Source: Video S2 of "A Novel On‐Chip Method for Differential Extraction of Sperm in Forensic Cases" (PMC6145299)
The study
The authors build a microfluidic chip meant to separate sperm from other cells in forensic samples. The glass floor of each channel is coated with Sialyl-Lewis X (SLeX), a sugar found on the coat of the human egg, which they test as a sperm-binding agent.

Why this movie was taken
It belongs to the tests of the coated surface. A sperm sample was put into a channel carrying the optimized coating (by the text, 0.25 mg/mL 4-ABAH linker, 0.5 mg/mL SLeX, 3% BSA blocking, 50 µm high channel). The spiked samples in the paper are thawed frozen human donor sperm kept 1–3 days at room temperature. The view is a single transmitted-light greyscale panel with no fluorescent marker described. Frame interval, scale, flow conditions and whether this is before or after the wash are not stated. The file repeats frames (1514). Small particles and bright blobs in the field are not identified by the paper.

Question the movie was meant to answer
How do sperm behave in a channel whose surface carries SLeX?

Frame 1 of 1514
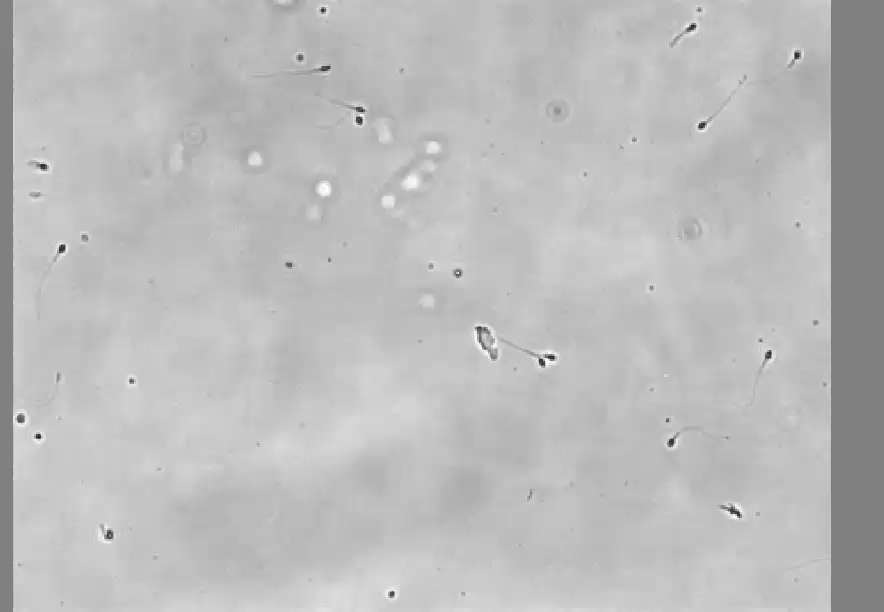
Human sperm are being tested on a glass floor that carries one of the egg coat's own sugars. Each cell has a compact head packed with DNA and capped by the acrosome, a midpiece of mitochondria, and a flagellum bent by dynein motors using ATP. In other work, SLeX is the most abundant terminal sequence on the zona's N-glycans, and SLeX-bearing sugars inhibit sperm-zona binding, although no single receptor explains it (PMC8329450). The coating offers that contact without an egg, while BSA should limit nonspecific sticking. The test is whether heads stay anchored, whatever the tails do. If the sample was handled like the paper's spiked ones, freezing and days at room temperature have probably left many cells immotile or with damaged membranes (freezing about halved viable human sperm in PMC4668351), yet such cells might still bind.

At the start, roughly a dozen sperm lie sparsely spread, most with dark heads and thin tails in focus together, so they lie nearly flat in one plane, probably near the floor. They are not neatly aligned, but all but two or so of the visible tails point into the same half of the field. Flow during loading could have swept the tails that way, although so few cells make this a weak bias. Two pairs sit head beside head, one with a tail reaching toward an irregular clump, so cells may also adhere to each other or to debris. A single frame cannot separate SLeX binding from settling, nonspecific sticking or slow swimming; heads that hold position over time would favour attachment.

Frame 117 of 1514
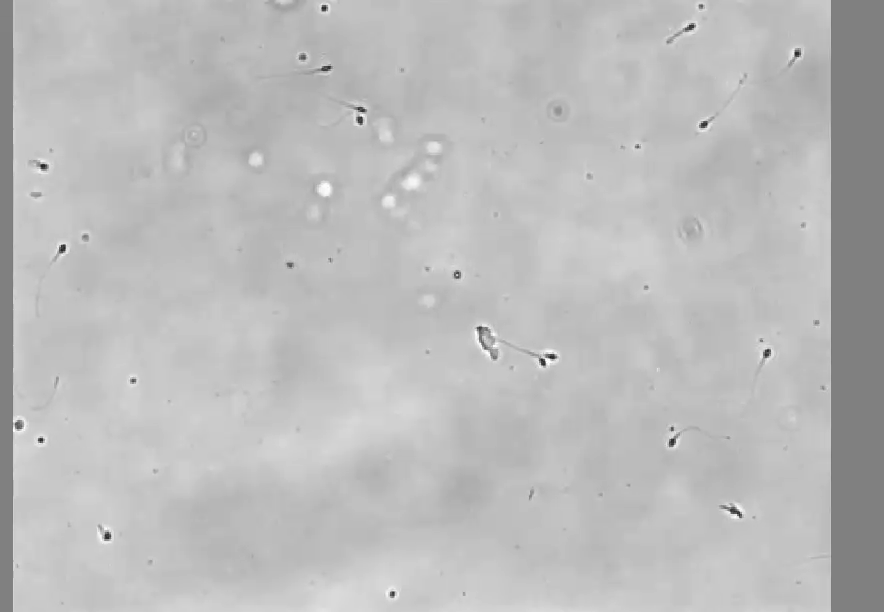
The sperm hold their ground: no cell swims away, and most heads shift by less than a third of a head length while small free particles wander further. The particles scatter as in thermal (Brownian) motion, with a slight shared drift but no flow sweeping the field. A round particle near the left edge, about as large as a sperm head, moves several times further than most heads, so the heads are probably restrained by more than their size. Adhesion to the coated floor would explain this, although the tail's drag and settling may also contribute.

One head is restless. In the pair beside the clump, the outer head rocks about its base by up to half a head length between successive images, while its partner and the clump stay still. It is probably hinged at its neck or tail and turned by thermal motion, but twitching of a weakly active flagellum is also possible, because the image interval is unknown. Elsewhere the flagella change modestly: the right-hand cell's tail loses its end hook, whereas the arched tail and the long curve of the cell near the top right corner persist. Retention fits SLeX binding, but without strong swimming or flow the bond is barely tested.

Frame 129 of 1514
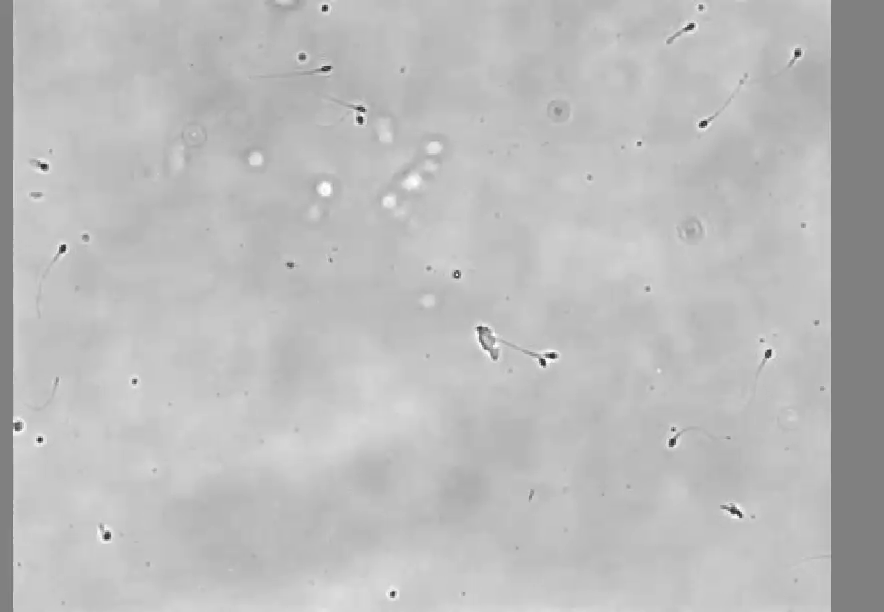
The sperm stay put and show no propulsive beating. Every head keeps its place and direction to within the small jitter between images, and the flagella hold nearly the same bends, including the arched tail of the cell at lower right and the long tail near the left edge. A regularly beating flagellum would be expected to pass through differing shapes, so the steady curves favour passive wobble over weak dynein-driven bending for the slight changes noted earlier. Probably these cells have too little ATP or membranes damaged by freezing, but the unknown frame rate leaves slow or intermittent beating possible.

Because the file repeats frames, this stretch holds only a few distinct images, and even the free particles shift just slightly. The stillness therefore adds little evidence for SLeX binding: immotile cells resting on the floor in quiet fluid would look much the same.

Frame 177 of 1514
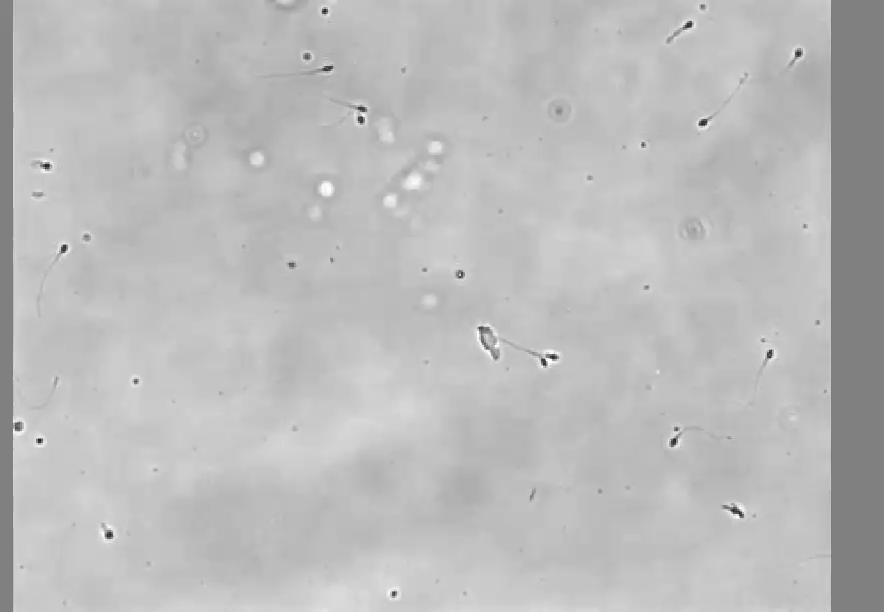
The sperm remain in place, and no flagellum shows a propulsive beat. Nearly all heads shift by the same tiny step, shared by the clump and the out-of-focus bright bodies, so this is whole-field drift rather than cell movement. Small particles still wander in opposing directions relative to the cells, consistent with Brownian motion in nearly still fluid.

Two sperm depart slightly from that shared step. The head of the cell near the top right moves the other way by less than its own length, while the cell at the left edge appears to turn a little about its head. Such rocking without escape probably means loose contact with the floor, either a few weak bonds or simple resting, whereas the other heads look more firmly held. The arched flagellum and the tail joining the head pair to the clump keep their shapes, again favouring inactive cells. Retention is still compatible with SLeX binding, but nothing here pulls hard enough to test it.

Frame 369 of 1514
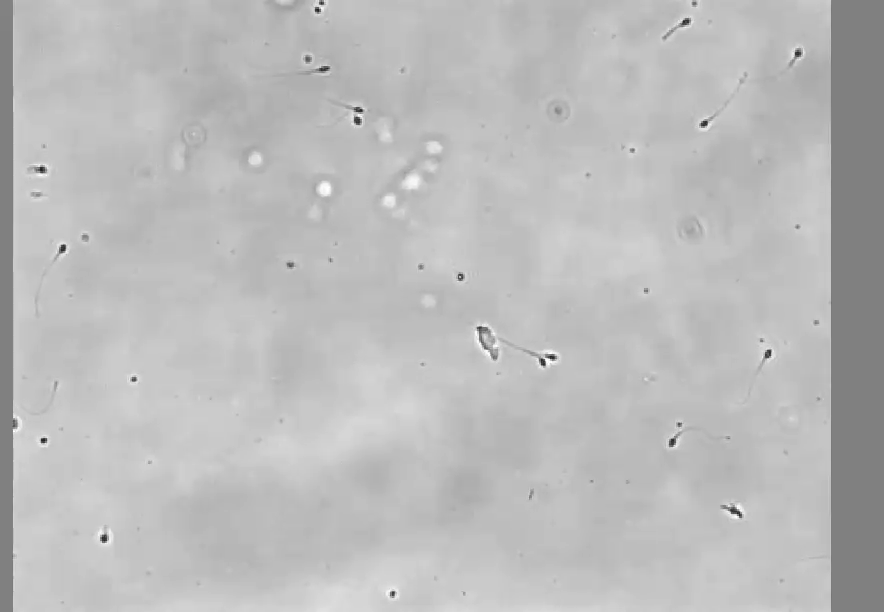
The sperm are now separating into held and loosely held cells. Most heads barely move relative to the field, including the inner head of the clump-linked pair and the cell with the arched flagellum, whose curve is still unchanged. The short-tailed cell near the left edge, however, creeps by about half a head length, and the cell at lower left moves by a similar amount in the same direction while turning by roughly 40 degrees. Neither displacement comes as a sudden stroke. The upper head-to-head pair and the straight-tailed cell creep less, toward the same side, and the free particles share that bias on average while scattering widely. Diffusion plus a weak drift of the fluid therefore explains this better than swimming.

Both of the most mobile cells show little tail in focus, so they probably touch the floor less than those lying flat. More SLeX bonds could hold the flat cells, but nonspecific tail contact, or the greater drag of a full-length flagellum, would also slow them. The coating may therefore be retaining most cells unevenly, although this cannot isolate the sugar's contribution.

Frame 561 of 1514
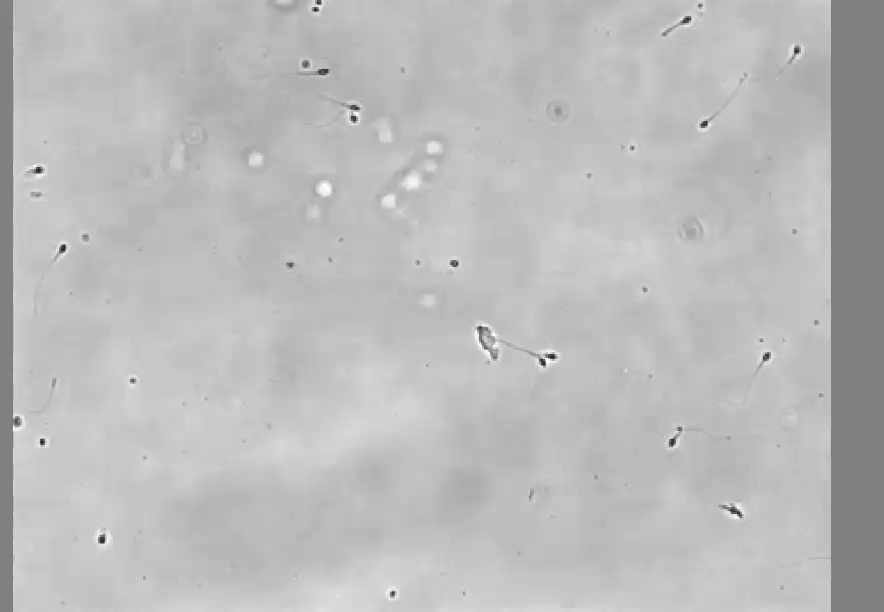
The sperm are still held without swimming, but weak restraint now shows in more cells. The two upper sperm lying head to head drift together, by less than half a head length, while the nearby out-of-focus bodies stay put. Their spacing is kept, so they are probably stuck to each other more firmly than to the floor. The short-tailed cell near the left edge shifts by less than a third of a head length but pivots until its tail slants, as a loosely tethered or merely resting cell would. The cell nearest the top right corner also moves by about a third of a head length. The movement is gradual and no flagellum shows a travelling beat, so thermal motion with slight local drift explains it best.

The inner head of the clump-linked pair, the lower long-tailed cell of the top right group and the arched-tail cell stay in place. One round particle travels more than a head length, yet others of similar size, including one at the bottom, have not moved. Particles, which may not be sperm, are therefore also retained, which weakens my earlier use of one wandering particle as evidence for head adhesion: the floor probably has some nonspecific stickiness despite BSA, alongside any SLeX binding.

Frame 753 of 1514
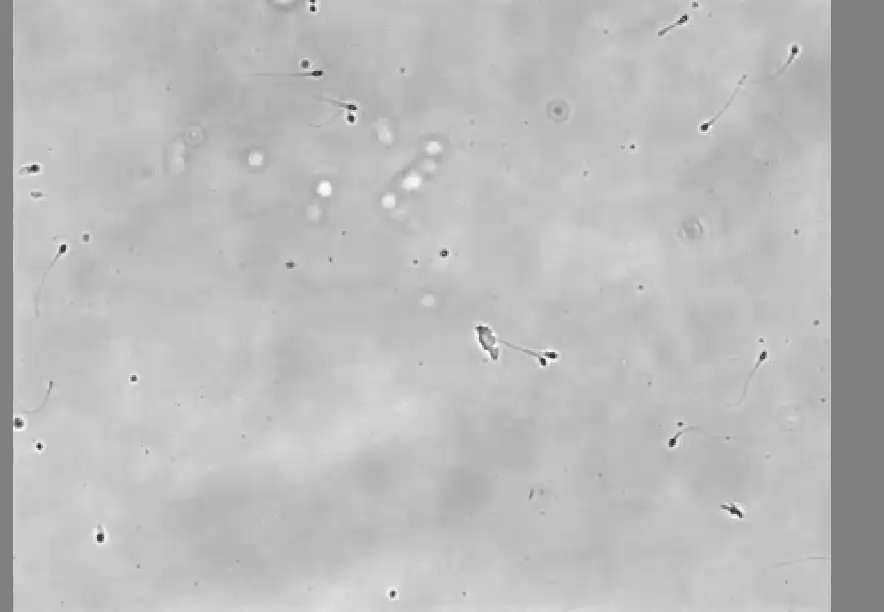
Several sperm are sliding slowly tail-first, which argues strongly against swimming, since flagellar propulsion normally drives a human sperm head-first. The straight-tailed cell above the upper head-to-head pair moves most, by more than half a head length. The pair, the two cells nearest the top right corner, the short-tailed cell at the left edge and one at the right shift less, but in roughly the same direction. This shared creep probably reflects weak local flow acting on loosely held cells. Free particles elsewhere move in other directions, so thermal motion still contributes.

The clump-linked pair, the arched-tail cell and the long-tailed cell near the left edge do not follow, so some attachments resist this small drag. The creeping straight-tailed cell has a long tail in focus, weakening my earlier suggestion that lying flat with a full-length tail ensures better retention. Bond number or strength may differ between cells, but SLeX binding and nonspecific adhesion remain indistinguishable here.

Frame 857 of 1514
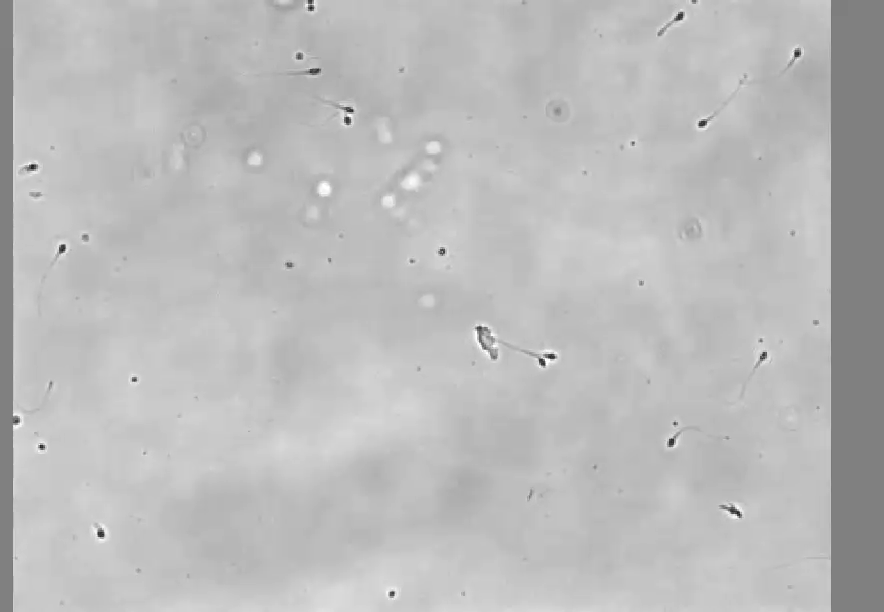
The loosely held sperm wander in different directions, so thermal motion dominates this interval. The upper head-to-head pair and the straight-tailed cell above it diverge, and the two cells nearest the top right corner shift in opposite senses, all by less than a head length. Weak flow is not excluded, because it may simply be hidden over so short a stretch: since the start, every loosely held cell has ended displaced toward the same side, by about half to just over one head length, an agreement that independent diffusion would hardly produce.

The pair keeps its spacing, as adherent cells would. The lower-left sperm shifts by about half a head length and pivots, slanting its short visible tail, which suggests resting contact or few bonds. The right-hand cell keeps its head near its place and its tail in the same hooked curve, with no beat.

The inner head of the clump-linked pair and the arched-tail cell keep their places, so firm retention persists in a subset, by SLeX binding or nonspecific sticking.

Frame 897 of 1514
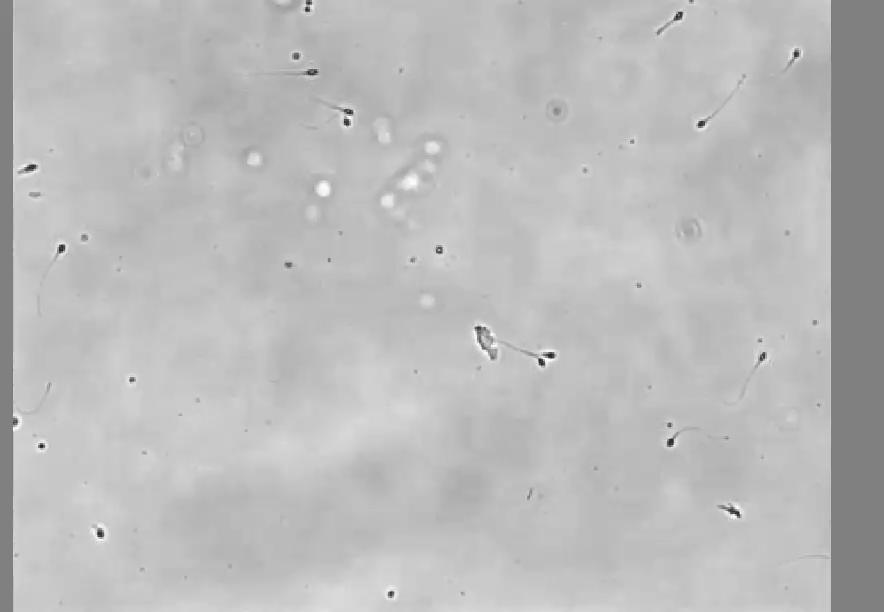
The sperm remain held and inactive, and the attachments look unchanged. Most heads move only with the tiny step shared by the clump and the out-of-focus bodies. The upper head-to-head pair creeps slightly as a unit, lower head leading, far less than a head length, so the two cells still seem stuck to each other while loosely held by the floor.

Several small free particles move further and in mixed directions, so Brownian motion dominates over this short stretch and any flow is too weak to show.

The flagella keep their curves. The right-hand cell's hooked tail stays in view, and the distal tail of the cell nearest the top right corner only dims, within image noise, so neither reports a beat or a tail leaving the focal plane. No bend travels along a flagellum, so the SLeX contact is still untested by propulsion.

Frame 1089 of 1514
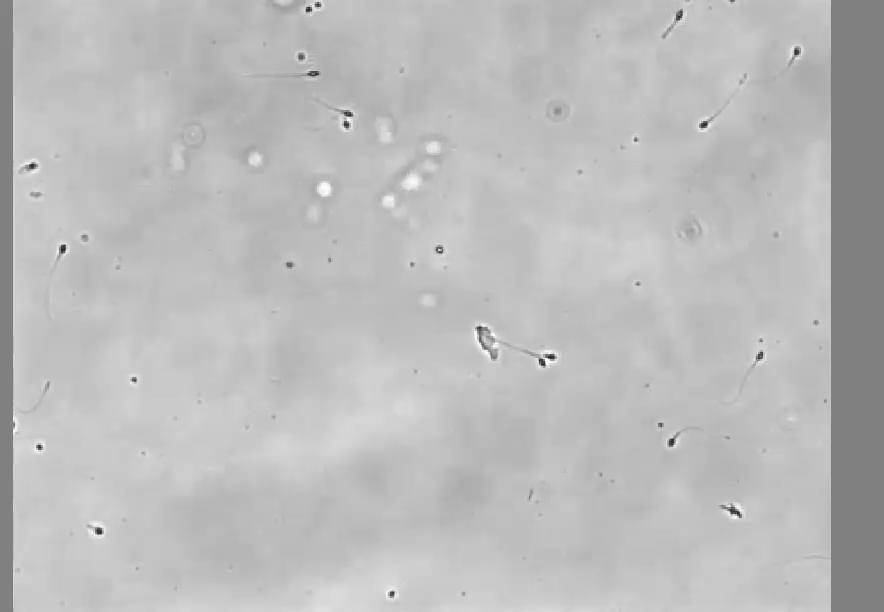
Some sperm now show what a head tether would look like: the head stays put while the tail swings around it. The long flagellum of the cell near the left edge sweeps slowly one way, keeping its gentle curve, while its head barely leaves its spot. The cell at the top right turns its visible tail around a nearly stationary head too. A beat would reverse and send bends along the tail, so thermal rotation, perhaps with a faint current, explains these swings better. I earlier counted the left cell as firmly attached, but only its head appears restrained. That fits SLeX contacts on the head, although a nonspecific head bond would pivot the same way.

The arched-tail cell keeps both head and tail fixed, so its tail may also be stuck. In the clump-linked pair the inner head is still, but the outer one goes on rocking about its base. The right-hand cell creeps by about a third of a head length, its tail moving with it, so it does not belong among the firmly held cells.

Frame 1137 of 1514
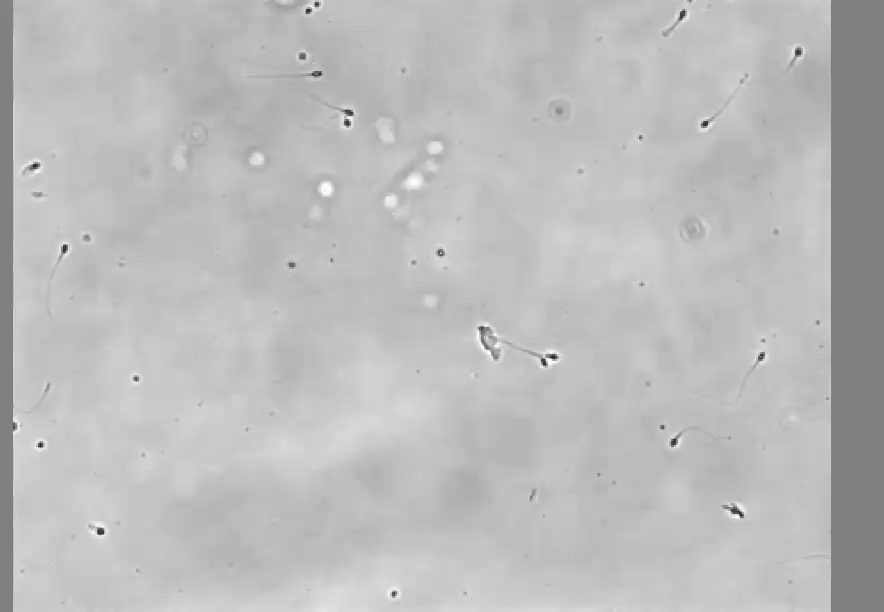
The sperm remain held without swimming, and the head-tether pattern now extends to the right-hand cell. Its head makes only the small step shared by the clump and the out-of-focus bodies, while its distal flagellum ends several tail-widths to one side of its former position. Last time this cell crept with its tail; now mainly the tail moves, so its head is probably restrained while its flagellum is free. One modest displacement, with no bend seen travelling along the tail, fits thermal motion or a faint current better than a dynein-driven beat.

The sperm nearest the top right corner keeps its head in place and its long tail in the same curve. The long-tailed cell near the left edge hardly continues its earlier swing, which argues against a steady current turning it. The inner head of the clump-linked pair and the arched-tail cell stay fixed. Head-first tethering suits SLeX, but nonspecific head adhesion would look the same.

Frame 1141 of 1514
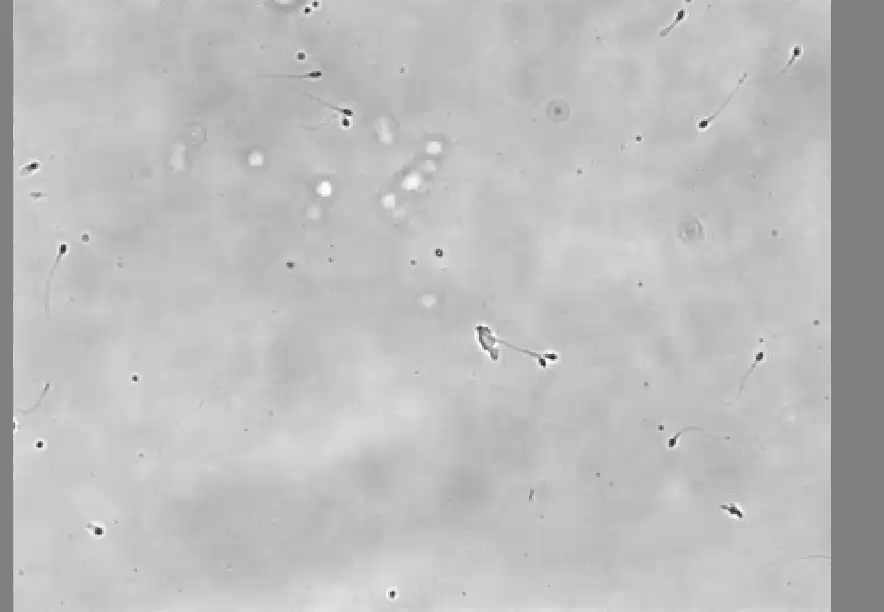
The sperm did not visibly change: with frames repeated, this interval spans only one distinct image step. Every anchored head, the clump, the out-of-focus bodies and even most free particles make the same tiny step, so the field shifted while the cells stayed put relative to one another. The arched flagellum and the long tail near the left edge keep their curves, and the right-hand cell's tail neither swings back nor continues its earlier displacement, so no beat is seen, although one image step could not capture a slow one.

The far end of the straight-tailed cell fades, but a change this quick and faint is within image noise and compression and says nothing about the tail's motion. Head retention is unchanged, and this stillness adds nothing to separate SLeX binding from nonspecific sticking or resting.

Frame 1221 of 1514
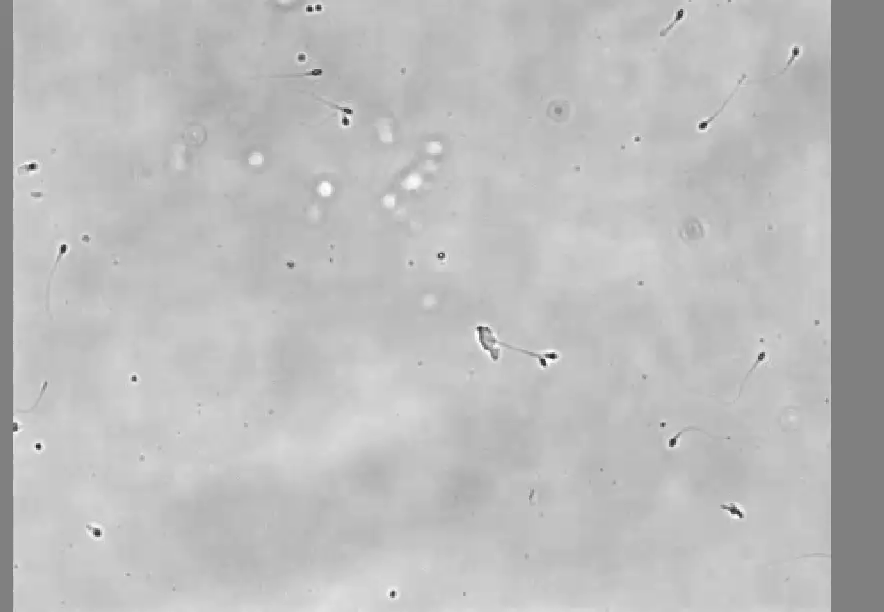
The sperm stay parked on the coated floor, and only the loosely held cells keep jostling. The short-tailed cell near the left edge turns about its head until its tail lies more level, and the lower-left cell slips by about a quarter of a head length. These are the same two cells that wandered earlier, so weak restraint looks like a lasting property of particular cells, probably those with few or no bonds, rather than a stage all cells pass through.

Thermal motion is enough to cause this: a joined pair of particles at the top edge also rotates, and single particles drift in differing directions. The right-hand cell's head creeps very slightly while its distal tail curves outward, consistent with a slack flagellum on a nearly fixed head; no travelling bend appears. The arched-tail cell remains fixed. In the clump-linked pair the inner head holds, but the outer head still rocks and the tail running to the clump slides sideways at its clump end by about a fifth of a head length, so that tail is not stuck down along its length. Stable retention in this subset fits SLeX binding, but without an uncoated comparison or stronger flow, nonspecific sticking remains equally possible.

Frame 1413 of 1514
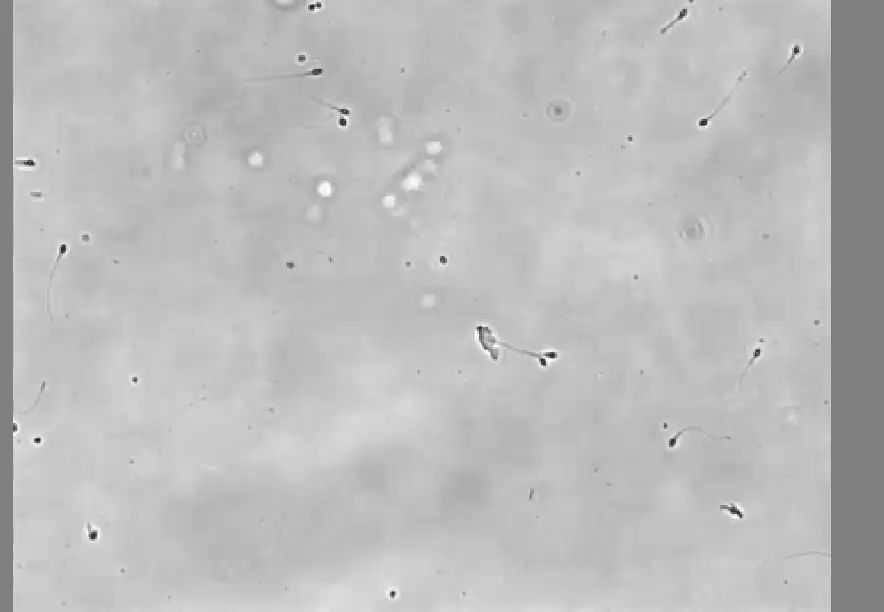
The right-hand sperm is slipping along the floor. Its head moves gradually by about half a head length, mostly sideways, while the particle just above it stays put and its tail straightens slightly. I called this cell head-tethered, but its head is at best loosely held, perhaps by a few bonds that let go and re-form, or it is only resting there. A swimming cell would advance along its head axis with bends travelling down its tail, and neither is seen, so diffusion, perhaps with weak drift, explains the slip better.

The two weakly held cells keep pivoting while they slide by about half a head length: the one at the left edge levels its tail, and the lower-left cell turns by tens of degrees until its short visible tail points upward. The upper head-to-head pair shifts by about a third of a head length as a unit, toward the same side. The arched-tail cell, the inner head of the clump-linked pair and the head of the long-tailed left cell remain fixed, while the outer head beside the clump still rocks back and forth. Retention therefore stays uneven from cell to cell, and SLeX binding cannot be told apart from nonspecific sticking.

